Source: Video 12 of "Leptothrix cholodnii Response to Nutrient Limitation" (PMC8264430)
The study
The authors grow the filamentous bacterium Leptothrix cholodnii SP-6, whose cells form chains wrapped in a self-secreted sheath, in microfluidic chambers. They supply media lacking particular nutrients and film how the cells grow.

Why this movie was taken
It tests the removal of two nutrients at once. Cells were pre-grown for about 2 days in the complete synthetic medium (MSVP), then filmed in MSVP-C-Ca, which lacks both the carbon source (sodium pyruvate) and added calcium; no calcium chelator is used. Single panel, greyscale transmitted-light view; no fluorescent label is mentioned. The square outline is the growth chamber, 100 µm × 100 µm and about 1.3 µm high, so cells stay in one plane. The printed clock appears to be hours:minutes, from 00:00 to 21:55, about 5 min per frame. The black scale bar has no printed value; judged from the chamber width it is about 10 µm. The paper does not explain the white arrow. Kept at 25 °C.

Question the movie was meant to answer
How do the cells and cell chains grow, and how are they arranged over time, when carbon source and calcium are both missing?

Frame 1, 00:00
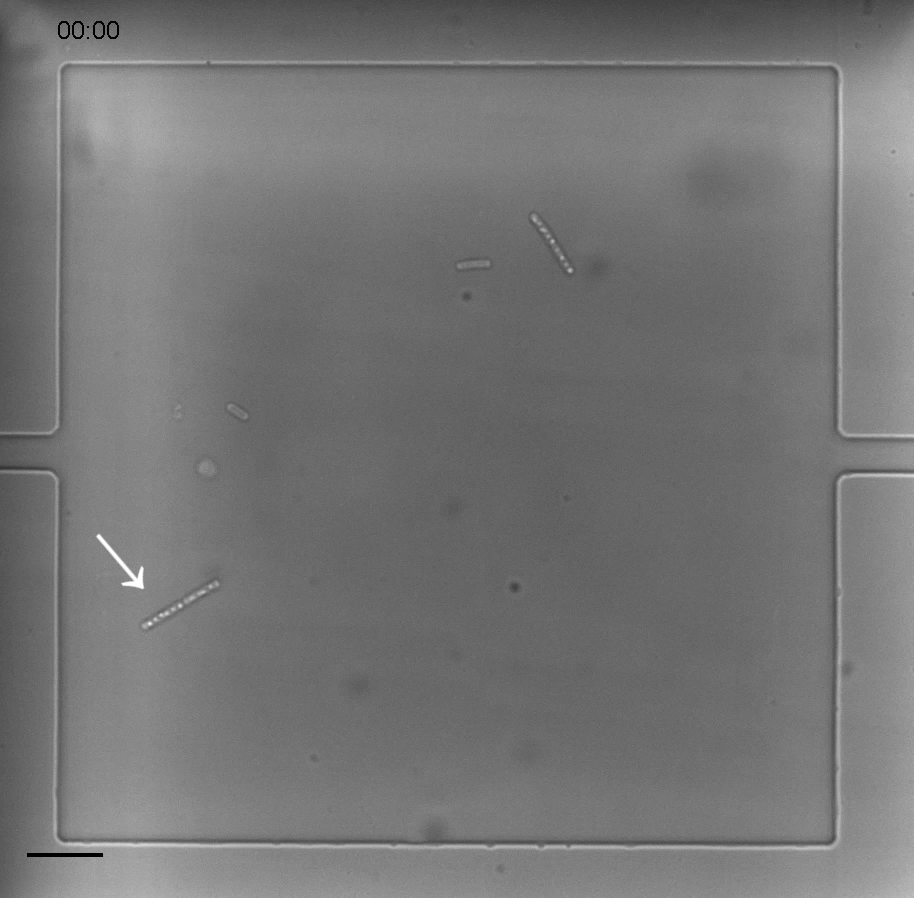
Leptothrix cholodnii SP-6 normally grows as a chain: each rod elongates and divides, but the daughters stay joined end to end inside a sheath they spin from secreted polysaccharide-rich nanofibrils. Growth along the chain therefore lengthens the whole filament. Pyruvate supplies both carbon and energy. Calcium is thought, from other work, to help the secreted fibrils hold together as a sheath and stick to surfaces. Removing both asks whether cells can still elongate and divide on what they carry, and whether the daughters stay in chains. Without a chelator, traces of calcium may remain.

At the start the population is sparse: two longer filaments, about 11 µm (arrow) and 9 µm, and two short rods of roughly 4 and 3 µm. The long filaments are packed with rows of refractile granules, whereas the short ones look nearly smooth. These granules are probably polyhydroxybutyrate, a carbon reserve that Leptothrix is known to store, laid down during the two days in complete medium, though no stain confirms it. If so, the cells enter starvation with unequal reserves, and the granular filaments should be better able to fund growth. Division sites and any thin sheath cannot be resolved here, and a single frame cannot show whether the cells are growing.

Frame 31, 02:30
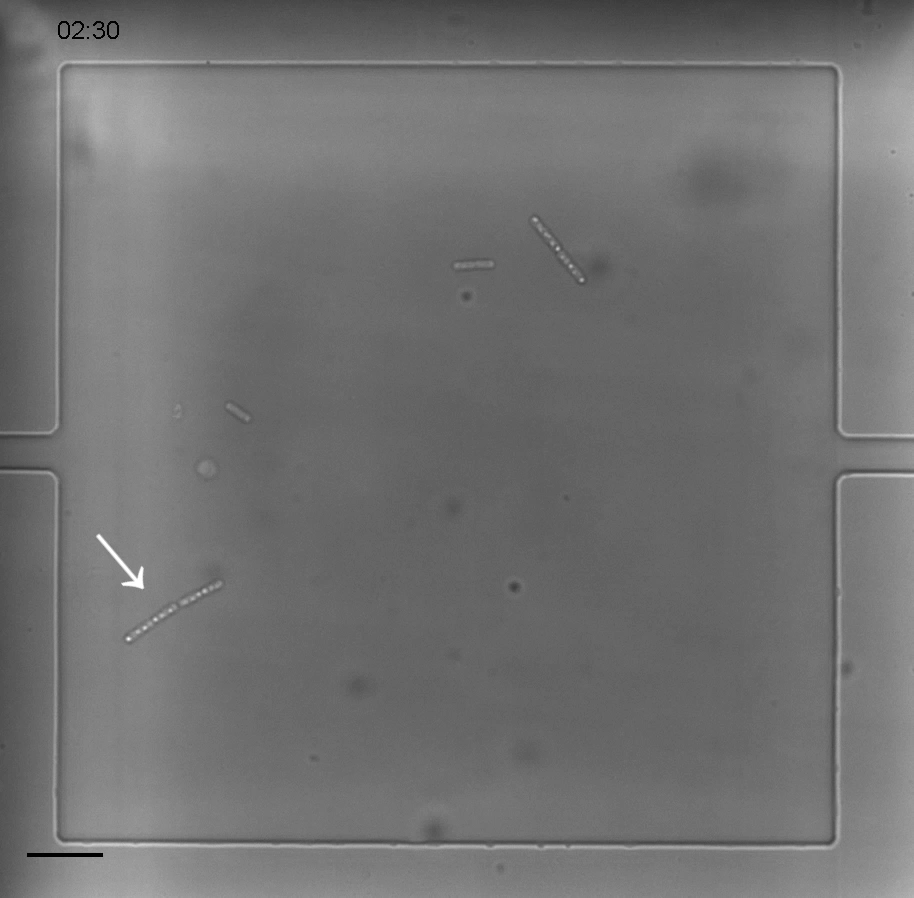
The cells keep elongating without supplied pyruvate or calcium, and the arrowed chain has split between two daughters. The break opens within the first 15 minutes, too soon to need much new growth, so the septum was probably already built in complete medium. One daughter segment jumps and swings away from its partner, leaving a gap of up to about 1.7 µm; later the gap narrows as they lengthen, and they now measure roughly 8 and 5.7 µm. Low calcium may have weakened the fibrils holding them together, but ordinary filament breakage is also possible, and an unseen strand could still tether the pair.

The other filament extends from about 9 to 10.3 µm, and the longer and shorter rods gain roughly 0.9 and 0.4 µm. All have grown about 15–25%, a slow rate that stored or carried-over carbon could support. The smooth rods grow proportionally about as well as the granular filaments, so my earlier expectation of a granule advantage is not supported so far.

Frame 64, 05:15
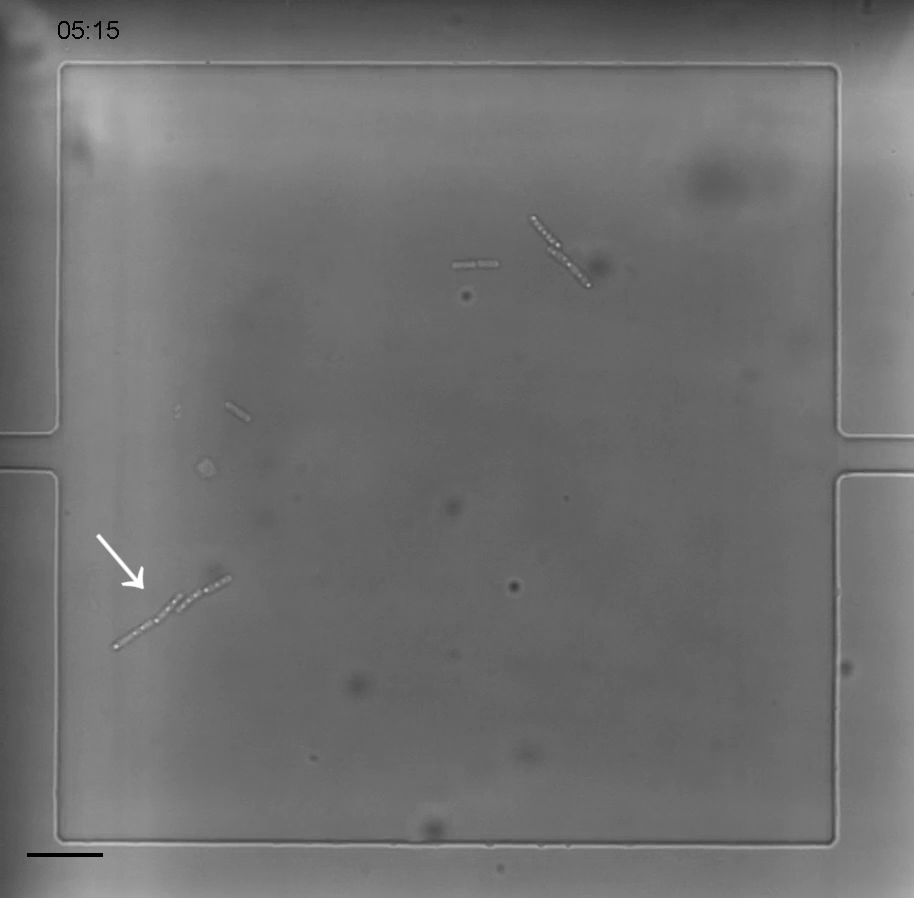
The daughters now separate and slide past each other instead of staying in one straight chain, so neither long filament is held by a tight common sheath. As the arrowed segments lengthen, their facing ends meet and then, from about 03:45, slip alongside each other until they overlap. The other long filament breaks at about 03:35, and its daughters' inner ends also pass each other. Friction at the outer ends probably makes sliding easier than pushing the whole segment outward. This second break, followed by a gap in the middle of the longer short rod at about 04:05–04:20, fits weakened cell-to-cell linkage without calcium, though carbon shortage could also impair sheath secretion.

Growth has not faded in the arrowed chain: its segments reach about 11 and 8 µm, nearly 40% longer than at 02:30, and the left one now bends at a probable new division site. The other granular filament and the longer rod gain only about 18%, and the shortest rod gains about 10%. Both rods in fact stop lengthening at about 03:45–04:05, while the granular pair is still growing, so the cells with fewer visible granules stall first. With so few cells, that is only a weak hint that reserves matter.

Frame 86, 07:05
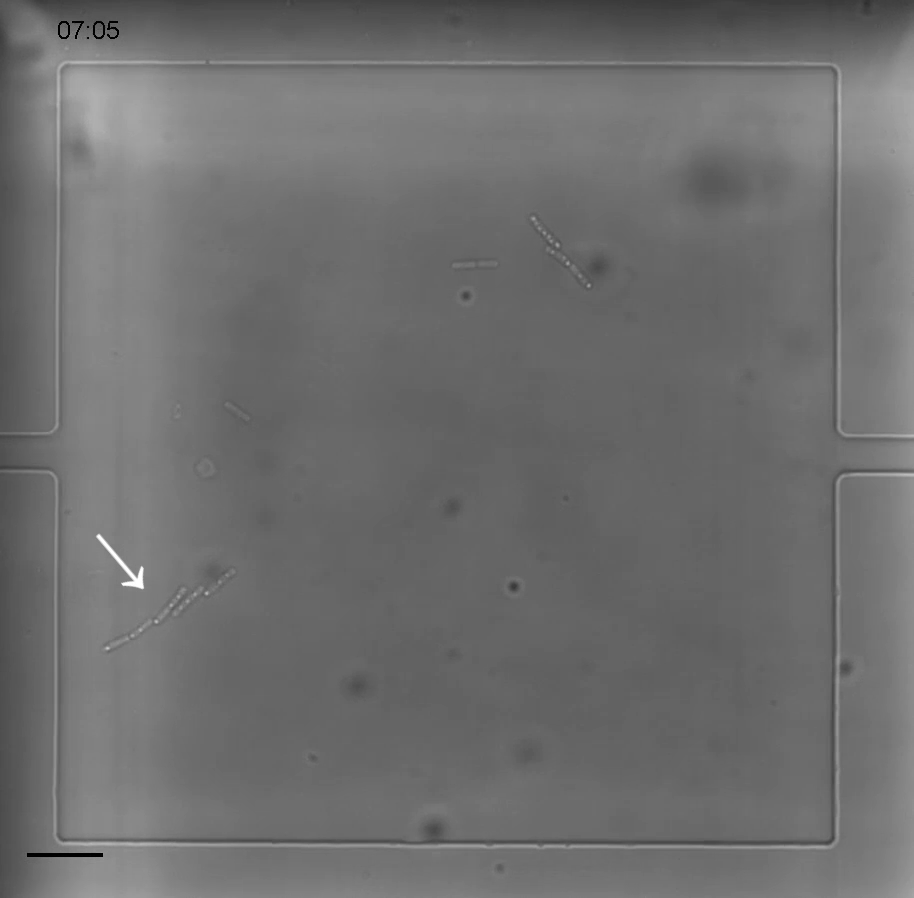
Growth has become unequal: the arrowed lineage keeps elongating and dividing, while the others have almost stopped. Its left segment extends from roughly 11 to 13 µm and its right one from about 8 to 9.5 µm, a gain of nearly 20% in under two hours and perhaps a little slower than before. The other granular pair and both short rods show no measurable gain.

The right segment kinks and then separates into two cells of similar length by about 06:45, and their facing ends are now offset. The left segment develops another bend within its outer half, probably a newer division site. New length pushes the outer ends outward by about 1 µm and deepens the overlap between segments, again arguing against a tight shared sheath.

The stalled pair still contains refractile granules, so if these are polyhydroxybutyrate, having a reserve does not ensure growth. The lineages may differ in mobilizing it, or in other carried-over nutrients.

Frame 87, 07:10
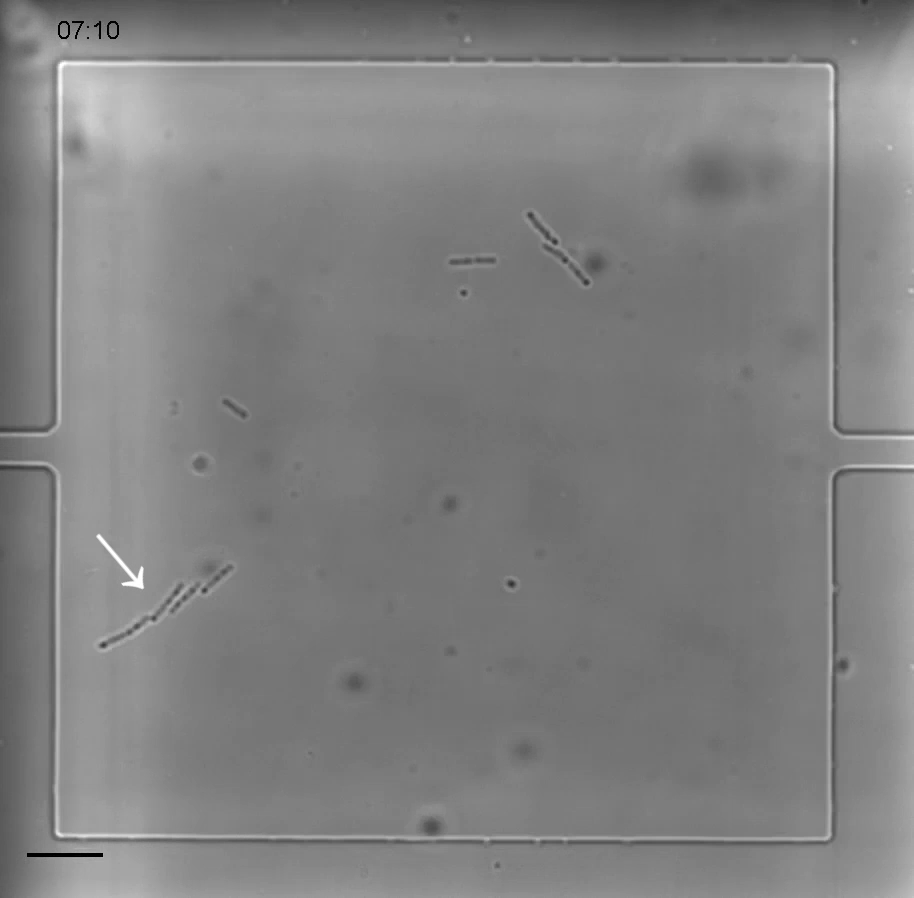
The cells show no biological change in these five minutes: every segment keeps its length, neighbours and overlap, as expected when even the fastest lineage gains only about 10% per hour. The cells and their granules turn from bright to dark together with the chamber walls, so this is a focus shift, not granule consumption, death or loss of cell contents.

The new focus does weaken one earlier reading. The longer short rod, which I called smooth, now shows several dark, bead-like spots resembling the inclusions in the long filaments, while the shortest rod has darker ends. The granule contrast I drew between lineages was therefore partly a matter of focus, and these rods may also have entered starvation with some reserve. If so, their early growth is easier to explain, but the later stall of all but the arrowed lineage still points to differences in using reserves or in another limiting nutrient.

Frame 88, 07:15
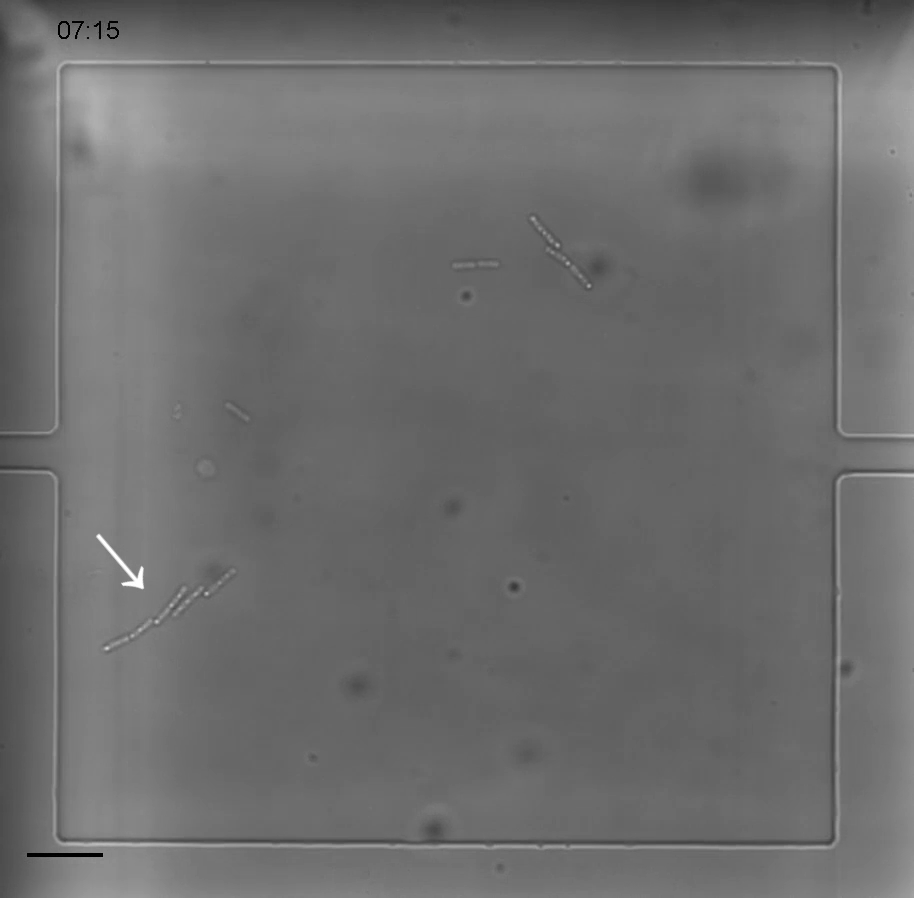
The cells again show no resolvable growth, division or rearrangement in these five minutes. Every segment keeps its length and the same overlaps with its neighbours, and the small displacement is shared with the chamber walls, so the cells are neither gliding nor being carried by flow.

The granules return to bright at once when the focus recovers, which confirms that the cells neither consumed nor lost them at 07:10. Within this shared focus, the arrowed lineage and the other granular pair still carry distinct bright granules, the longer short rod shows only fainter beading on either side of its central gap, and the shortest rod looks nearly smooth. I therefore discounted the contrast between lineages too strongly at 07:10: the short rods may contain some reserve, but probably as fewer or smaller inclusions. Even so, the granular pair stalled while the arrowed lineage grew, so visible granules alone still do not explain which cells keep growing.

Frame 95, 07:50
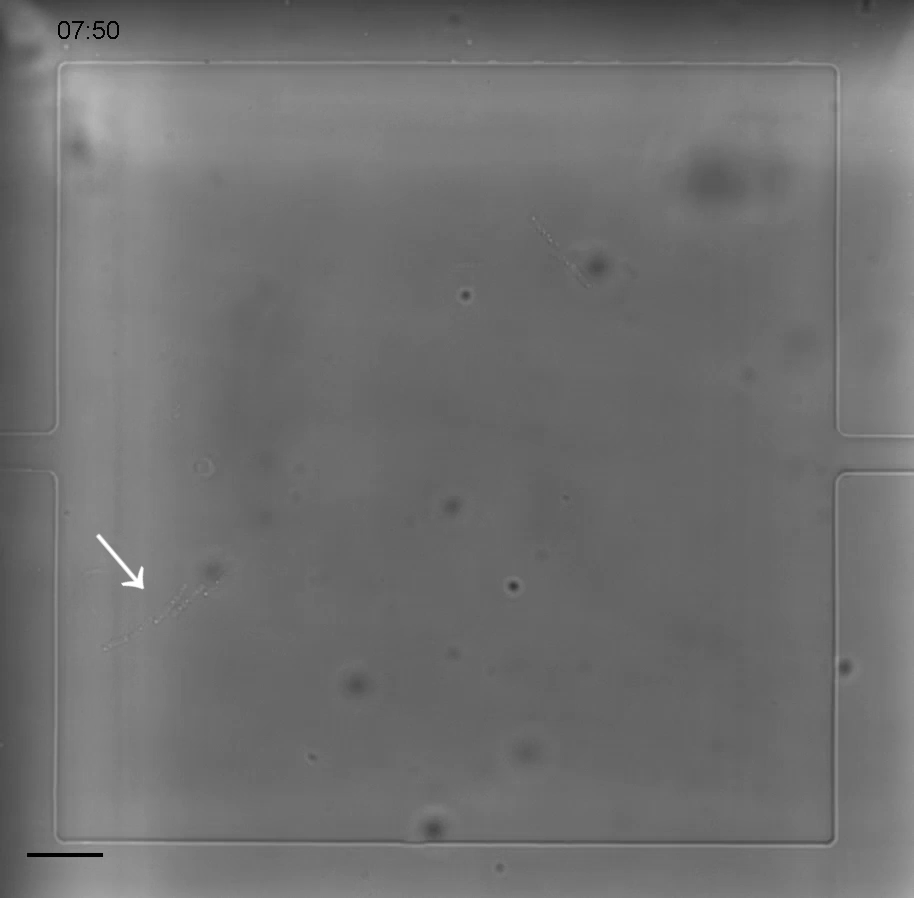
The arrowed lineage keeps its arrangement but goes on elongating through these 35 minutes. While its ends remain clear, up to about 07:35, the outer tip and the overlapping inner tip of the longest segment each advance by nearly 0.2 µm, in line with its earlier rate of about 10% per hour. No new separation appears, so this new length only deepens the overlap and pushes the outer end outward. The poor focus at the end hides the last part of the advance.

The cells have not lysed: their outlines fade together with the chamber walls, and the same fading at 07:25 reversed five minutes later. With the cell bodies almost invisible, rows of point-like granules still mark the arrowed lineage and the stalled pair, as expected for compact inclusions denser than cytoplasm. The short rods leave almost no such dots, which supports their having fewer or smaller inclusions. The stalled pair's remaining granules suggest that its reserve, if they are polyhydroxybutyrate, was not exhausted when growth stopped.

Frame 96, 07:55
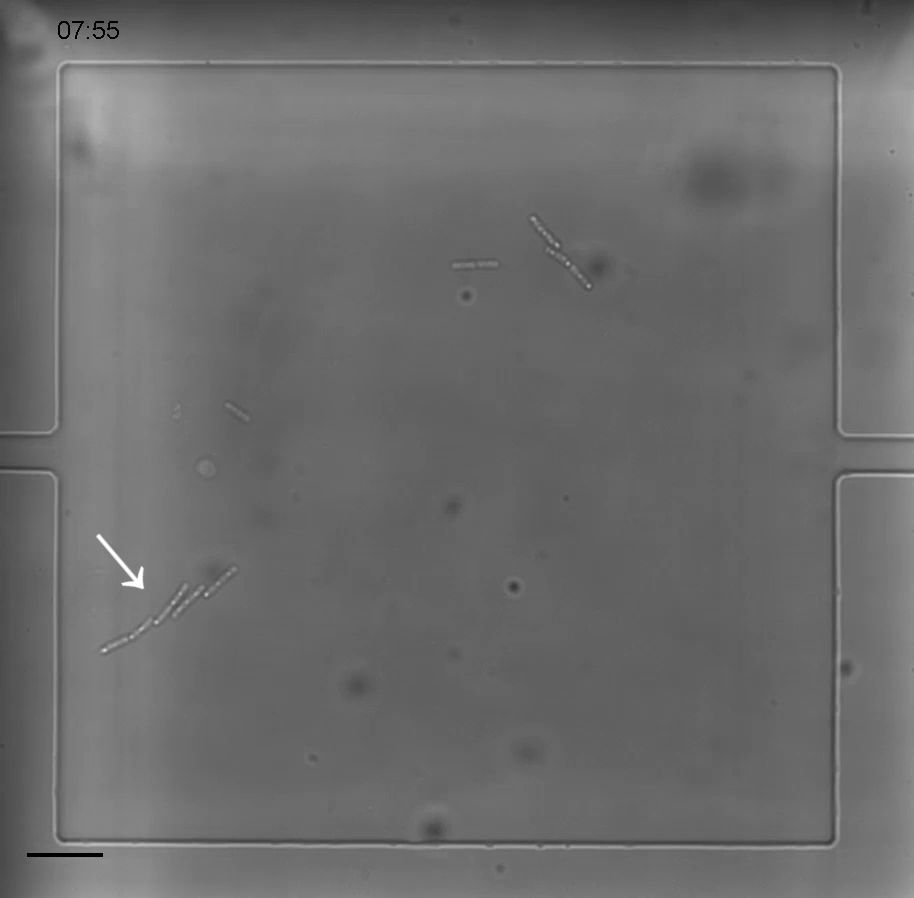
The cells remain intact after nearly eight hours without supplied pyruvate or calcium, with no new separation in these five minutes. Their bodies reappear as focus recovers, with bright granules still lining the arrowed lineage and the stalled pair.

The arrowed lineage now resolves into about five rod-like units, roughly 4–6 µm long: three end to end in the left segment, meeting at slight bends, and two offset rods on the right. Bends where units meet fit my earlier reading of them as division sites. The two segments measure about 14 and 10.5 µm, and both tips of the longer one stand about 0.4 µm beyond their positions at 07:15, so growth is continuing at close to its earlier pace.

By contrast, the two halves of the longer short rod, which no longer lengthens, stay nearly in line across their central gap. Probably a division site alone does not displace daughters, and continued elongation is needed to push weakly linked cells past one another.

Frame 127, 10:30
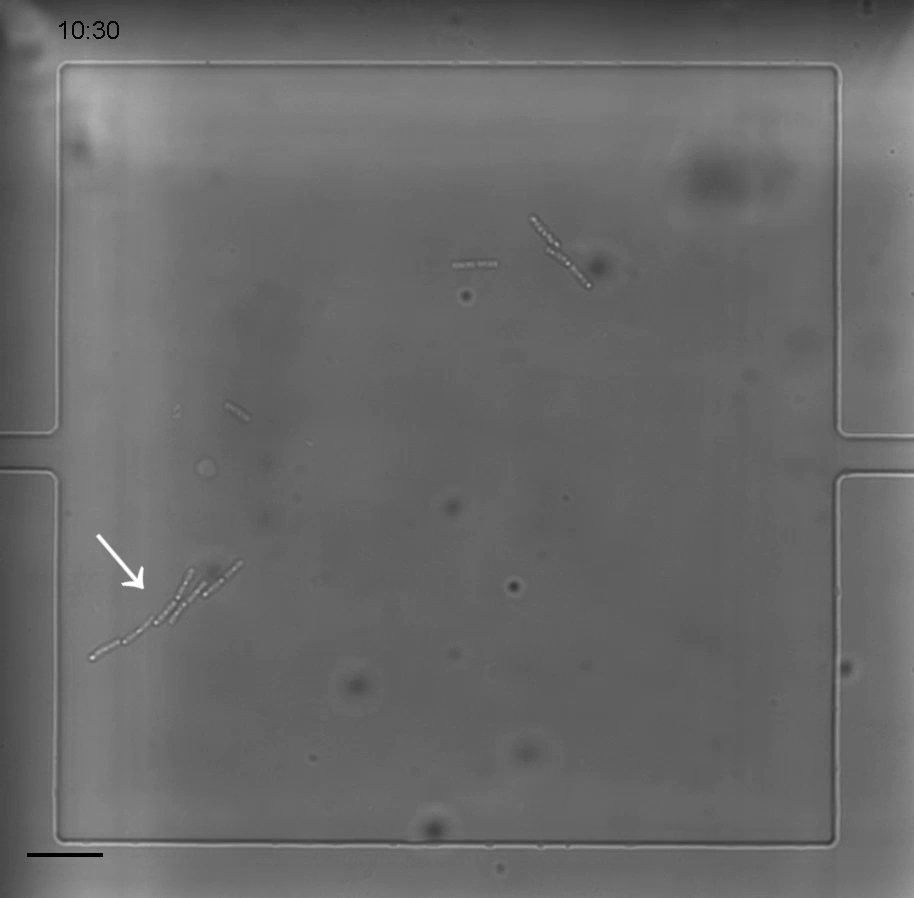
Growth continues only in the arrowed lineage, which elongates steadily. Its left segment extends from about 14 to 17–18 µm and its right from about 10.5 to 13–14 µm, roughly 9% per hour, close to the earlier rate. The lineage has now almost tripled its original 11 µm length, so it is making new biomass rather than only finishing septa begun in complete medium.

The left segment's innermost unit lengthens most visibly and now kinks near its middle, probably at another division site. Less than half of the new length moves the outer ends apart; the rest slides the inner cells further past each other, so a common sheath still does not confine them.

The stalled pair and both short rods keep their size and remain intact. The longer rod, nearly smooth before, now shows about three distinct beads in each half at comparable focus. Its inclusions may be standing out as the cytoplasm thins during starvation, or new ones may have formed; the contrast alone cannot tell. The shortest rod lies nearly as close to a side channel as the arrowed cells, so local supply is an unlikely explanation for the stall. A difference in internal reserves or physiological state is more probable, although granules persist in both growing and stalled cells.

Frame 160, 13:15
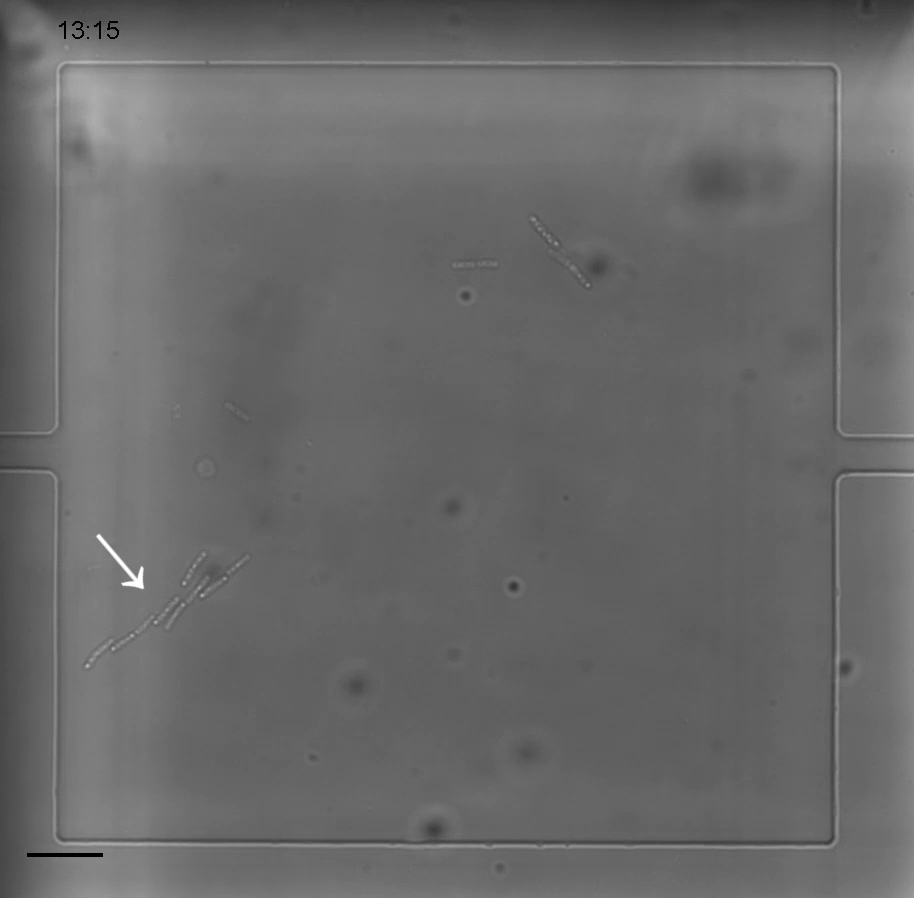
A cell in the stalled pair suddenly loses its contents. Between about 10:40 and 10:55 the inner cell of one segment fades from a granular rod to a faint, cell-shaped outline, while the cells touching it stay bright in the same focus, and it does not recover. Such a ghost probably means that its envelope failed and it lysed, though no viability dye confirms it. In related Leptothrix, and under acidic conditions also in SP-6, calcium suppresses autolysis (PMC4381217), so the missing calcium may contribute. Its row of granules, if reserves, did not protect it.

The arrowed lineage keeps growing, but more slowly. Its combined segment length rises from roughly 31 to 36–37 µm, about 6% per hour against 9% before, perhaps because usable carbon is falling. New bends and breaks suggest about nine units of 3–5 µm, so division continues as elongation slows.

The left segment's kinked innermost unit breaks away at about 12:00, and the gap then widens to almost 2 µm. A break after hours of kinking suggests that growth strained a weak daughter junction until it gave way, through low calcium, poor carbon supply for secretion, or both. The outermost unit also tilts, its inner end offset from its neighbour. The other stalled cells neither lengthen nor rearrange.

